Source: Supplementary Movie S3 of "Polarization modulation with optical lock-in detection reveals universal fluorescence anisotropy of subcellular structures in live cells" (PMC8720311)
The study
The authors develop OLID-SDOM, a fluorescence polarization microscopy method. The sample is excited with rotating linearly polarized light, the signal at the modulation frequency is extracted, and deconvolution gives a super-resolved image plus the in-plane orientation of the fluorescent dipoles. They apply it to several structures in cells.

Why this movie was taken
It is part of the imaging of dendritic spines in live cultured hippocampal neurons (species not stated), stained with the lipophilic membrane dye DiI. It is a single enlarged view of one spine and its surroundings. The black-red-yellow scale appears to be reconstructed fluorescence intensity (no colour key is given). The blue marks, one per pixel, show dipole orientation by their direction and orientation uniformity (OUF, a measure of anisotropy) by their length. There are 30 frames; the printed clock runs from 0 to 29 s, about 1 s per frame. Scale bar 0.5 µm. No structures are labelled in the frames.

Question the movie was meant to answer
How do the shape of a spine and the dipole orientation within it behave over about half a minute?

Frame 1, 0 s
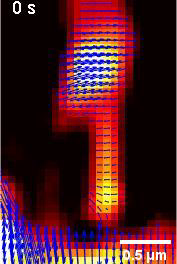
A dendritic spine is a small outgrowth of a neuron's dendrite that usually receives an excitatory synapse on its head, while its narrow neck partly isolates the head's calcium and signalling molecules from the shaft. In spines generally, branched actin shapes and remodels the head within seconds. DiI inserts into the lipid bilayer and diffuses along it, so its intensity reports stained membrane, and its dipole direction reports how the dye is held in that membrane. The movie asks whether shape and dipole alignment hold or shift over 30 s.

Now the spine has a bulky, membrane-rich head, roughly 0.6 µm wide and lopsided toward its thin process. The paper's wider view of the same neurons shows the head continuing, beyond this field, into a thin branch. The process, about 1 µm long, is therefore not a neck rooted in the shaft it faces but a filopodium-like extension reaching toward a separate neighbouring neurite, probably another dendritic shaft. Membrane signal drops in the roughly 0.2 µm between tip and shaft, but contact cannot be excluded at this resolution. Dipoles lie across the long axis in both head and process, and the longer marks in the head indicate more uniform orientation there. At the tip they tilt, and on the shaft they point across its edge. The marks thus tend to cross the nearest membrane edge. DiI's chromophore is thought to lie near the membrane plane, which would favour marks along an edge, so what sets this alignment is unclear; unresolved opposite walls are also averaged.

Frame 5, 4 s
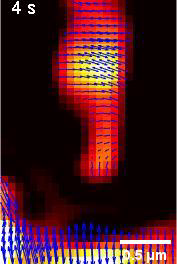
The spine's process pulls back from the neighbouring shaft, which holds its position, so drift of the whole sample is not the cause. The tip stays near the shaft until about 2 s, shortens slightly by 3 s, then recedes about 0.3–0.4 µm in the last second. Its dipoles tilt progressively and now lie along the process, while those farther up still lie across it; the dye there may be following the membrane of a rounded end, because these marks cross the tip's edge as the others cross the sides.

Actin-driven retraction is the likeliest cause. The paper's widefield view of the same spine shows the same shortening, with no broadening of the process that would suggest defocus. Loss in deconvolution is therefore not the explanation, bending out of focus is less likely, and rupture seems unlikely because no detached piece is left behind.

The head persists. Its basal lobe bulges outward with turned dipoles at 1 s, then merges into a smoother taper by 4 s, as expected of a motile spine surface.

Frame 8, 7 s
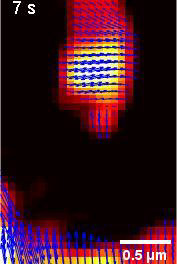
The process keeps shortening from its free tip. It loses about 0.1 µm in each of the next two seconds, then about 0.25–0.3 µm in the last, leaving a stub about 0.25 µm long under a blunter head. The shaft stays put, so the gap widens. Dipoles lying along the process travel with the receding end, so the same stretch of membrane goes from cross-aligned to axial before vanishing. That favours a moving, rounded tip over dimming in place, although deconvolution at a moving edge could mimic it.

The last step far outpaces the net actin retrograde flow of about 0.14 µm per minute measured in spines of cultured rat hippocampal neurons (PMC2771285), so membrane tension may be collapsing a tip whose actin support has failed.

The head's brightness and dipole tilt fluctuate from second to second without a trend, partly because alternate frames differ slightly in brightness and position. Total signal in head and process falls by roughly a fifth while the whole field dims by about 4%. There is therefore no sign that withdrawn membrane accumulates in the head; where it goes is not shown.

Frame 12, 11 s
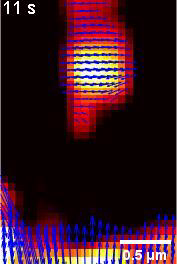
The head's underside is remodelling: it finishes losing its old protrusion and then puts out another from the opposite side. The stub fades and shortens by 8 s, spreads into a broad, faint skirt at 9 s, and is almost gone by 10 s. The new projection begins as a faint nub at 10 s, then lengthens by roughly 0.15 µm within a second, about 0.2 µm to the side of the old stub.

A burst of actin polymerization could push out membrane at about this speed, as in fast filopodia. A thin process swinging through the focal plane would look similar, and this quick return makes collapse of an unsupported tip a less complete explanation.

The new tip's dipoles are weakly aligned and lie mostly across it, so the axial alignment seen earlier is not a fixed signature of a rounded end. Dipoles across the head stay strongly aligned, while those at its lower corner tilt intermittently. The bulk head therefore holds its membrane organization while its edge changes.

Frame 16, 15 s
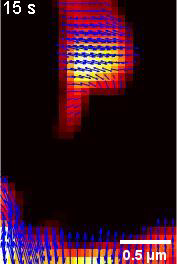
The head pulls its underside back while the new protrusion holds on, so a stub becomes a slender process. Its tip gains no more than about 0.1 µm by 13 s and gives it back by 14 s, leaving no net advance by 15 s; a step this small is near the limit of what can be read, because alternate frames shift and brighten slightly. The head's lower edge meanwhile withdraws about 0.15–0.2 µm, mostly after 13 s. The process narrows and its end bends sideways. The shaft stays put and the head does not broaden as it would in defocus, so this is local reshaping, probably driven by actin turnover.

Dipole order in the process is brief: its marks become longer and oblique at 13 s, then weaken. At the head's lower corner, opposite the process, dipoles tilt at 14 s and become nearly axial by 15 s as the underside flattens, while the head's core stays cross-aligned. These corner marks point across the local edge, as they do at the shaft and as axial marks did on the retracting tip, so the direction of the nearest membrane edge may set the alignment.

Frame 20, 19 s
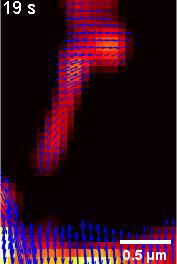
The protrusion resumes growth as the head gives up its bulk, so the spine is shifting from a swollen shape toward a long, filopodium-like one. The tip creeps about 0.05 µm per second until 17 s, then advances about 0.13 µm per second, bending sideways toward the raised part of the shaft without touching it. Meanwhile the head's underside retreats about 0.2 µm and its bright core dims by about 40%, unevenly, with the brightest membrane briefly reaching into the process root at 18 s.

Some head membrane may feed an actin-driven extension, but that cannot account for all of it, because head and process together lose about 30% of their signal while the whole field dims by about 10%. The rest may have drawn back into the branch beyond the head, though no clear gain is seen there. The head keeps its width as it dims, so a slide out of focus is not evident.

Dipole order is less stable than shape: marks turn axial at the tip at 16 s, oblique along the process at 17 s, then mostly across its root at 18 s. The head's axial corner marks disappear as that corner withdraws. The upper head stays cross-aligned.

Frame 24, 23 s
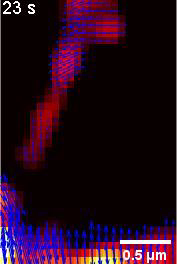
The head keeps withdrawing, but the protrusion no longer gains what the head loses. The tip creeps about 0.07 µm toward the shaft until 21 s, shortens or fades by 22 s, then swings about 0.1–0.15 µm sideways toward the shaft's raised part without touching it. The head's underside recedes sharply from 20 to 22 s and returns slightly, for a net loss of about 0.25 µm, while head and process both dim.

Together they lose about 30% of their signal, whereas the shaft and the whole field dim by only 6–7%, so bleaching explains little of it. The process does not broaden as it dims, which argues against defocus. Loss of membrane area from both parts fits best, with the head drawing back toward its branch as tension and actin reshape it.

The process root appears to swell at 22 s and then narrow above a faint waist, but the widefield view shows only a 10–15% dip there, so strong gathering of membrane is not established.

Root dipoles turn from oblique toward transverse and grow more uniform at 22 s despite dimming, whereas the tip's marks lie along the process. Dipole order is therefore not simply following dye brightness.

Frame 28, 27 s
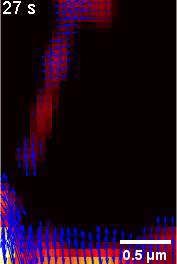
The head keeps withdrawing while the protrusion's tip holds its distance from the shaft, so the thin process lengthens mainly at its root. The head's underside recedes about 0.17 µm, stepwise and mostly after 25 s. In the last second the root also shifts toward the shaft's raised side, leaving the process straighter. The tip may be held by adhesion to the substrate or a neighbour while actin and membrane tension reshape the head, but no contact is visible. Head and process lose a further quarter to a third of their signal while the whole field dims by about 9%, and the process does not broaden, so neither bleaching nor a slow slide out of focus explains the loss well.

The waist below the root looks faintest around 26 s, but in the widefield view it is a dip of about 10% that is absent by 27 s, so uneven membrane along the process is weakly supported.

Tip dipoles stay axial and become more uniform from 25 s even as the tip dims. Their persistence argues against random noise, but blurred light from the bright shaft, whose edge dipoles point the same way, could contribute. Root dipoles instead are weak and oblique from 24 to 26 s, and lie mostly across the root again at 27 s.

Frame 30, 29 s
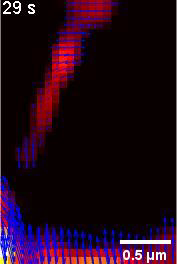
The spine stops giving up its head, and membrane signal returns to the upper half of the thin process. The head's underside holds its position, while the process root brightens by about a third in the last second. The stretch just below it brightens too, but the tip-side third dims slightly, so signal shifts toward the root. The shaft and the whole field do not brighten, so a change in illumination is unlikely. The step also exceeds the small brightness alternation between frames, because the root is brighter than at 27 s as well. DiI should even out along membrane this short within about a second, so the root probably holds more membrane area; the process keeps its width, so a return to focus is less likely.

The root and head edge also shift about 0.07 µm away from the shaft's raised side while the dim tip stays put, slanting the process again, as if pivoting on a held tip.

Root dipoles become transverse and more uniform by 28 s, before the main brightening, while the tip's stay axial. Over the movie, both shape and dipole order change within seconds, but not in step.

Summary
A dendritic spine is a membrane-bounded protrusion usually shaped by actin. DiI reports its stained membrane and, through dipole direction, how the dye is held there. At 0 s the spine has a bulky head and a process about 1 µm long. The paper's wider view shows that the head joins a thin branch beyond this field, and that the process is a filopodium-like extension reaching almost to a separate shaft. By 7 s the process has shortened by about 0.8 µm, and by 10 s it is almost gone. A new protrusion emerges beside the old site on the head's underside at 10–11 s, becomes slender by 15 s and lengthens until about 21 s. Meanwhile the head's underside withdraws toward its branch, mostly after 15 s, by about 0.8 µm over the movie. From 23 s the tip roughly holds its distance from the shaft, and at 29 s the process root brightens. Head and process lose about three quarters of their signal, while the whole field loses nearly half, so bleaching explains only part. The shaft keeps its position and the process does not broaden, so these changes are local and defocus is unlikely. Actin turnover and membrane tension probably drive them, but neither was imaged.

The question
The movie answers partly. The imaged shape changes strongly within seconds: a head with a long process at 0 s, a blunt head with a stub at 7 s, a new process at 15 s, and a slender, filopodium-like form at 23 and 29 s. Dipoles in the head's core stay mostly transverse while it is visible, but those at its edges and in the process reorient repeatedly, becoming axial in the stub at 7 s and at the tip at 29 s. Until about 20 s the marks tend to cross the nearest membrane edge, so part of this reorientation probably follows changing shape. Orientation and uniformity do not simply follow brightness. A single plane cannot fully separate remodelling from tilt, weak marks in dim regions are less reliable, and alternate frames differ slightly in position and brightness, so the smallest second-to-second changes should not be read as biology.

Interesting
1. One process is lost and another appears beside it within about 4 s (7–11 s). This probably reflects rapid turnover of filopodium-like protrusions; the widefield view shows the same loss and return, though one process moving through depth is not ruled out. Fast volumetric imaging with an actin reporter, with and without latrunculin, would test it.

2. The tip holds its distance from the shaft from 23 to 29 s while the head withdraws and the process slants. It may be adhering to the substrate or a neighbour. Confidence is low to moderate, since no contact is visible. Labelling axons and adhesion molecules, or pulling with an optical trap, would test this.

3. Root dipoles become more uniform at 28 s, before the root brightens at 29 s. Membrane geometry or lipid order may change before membrane area does. Confidence is low: this is one event, and the background or deconvolution could contribute. Repeated events, an order-sensitive dye and simulated moving tubes would test it.

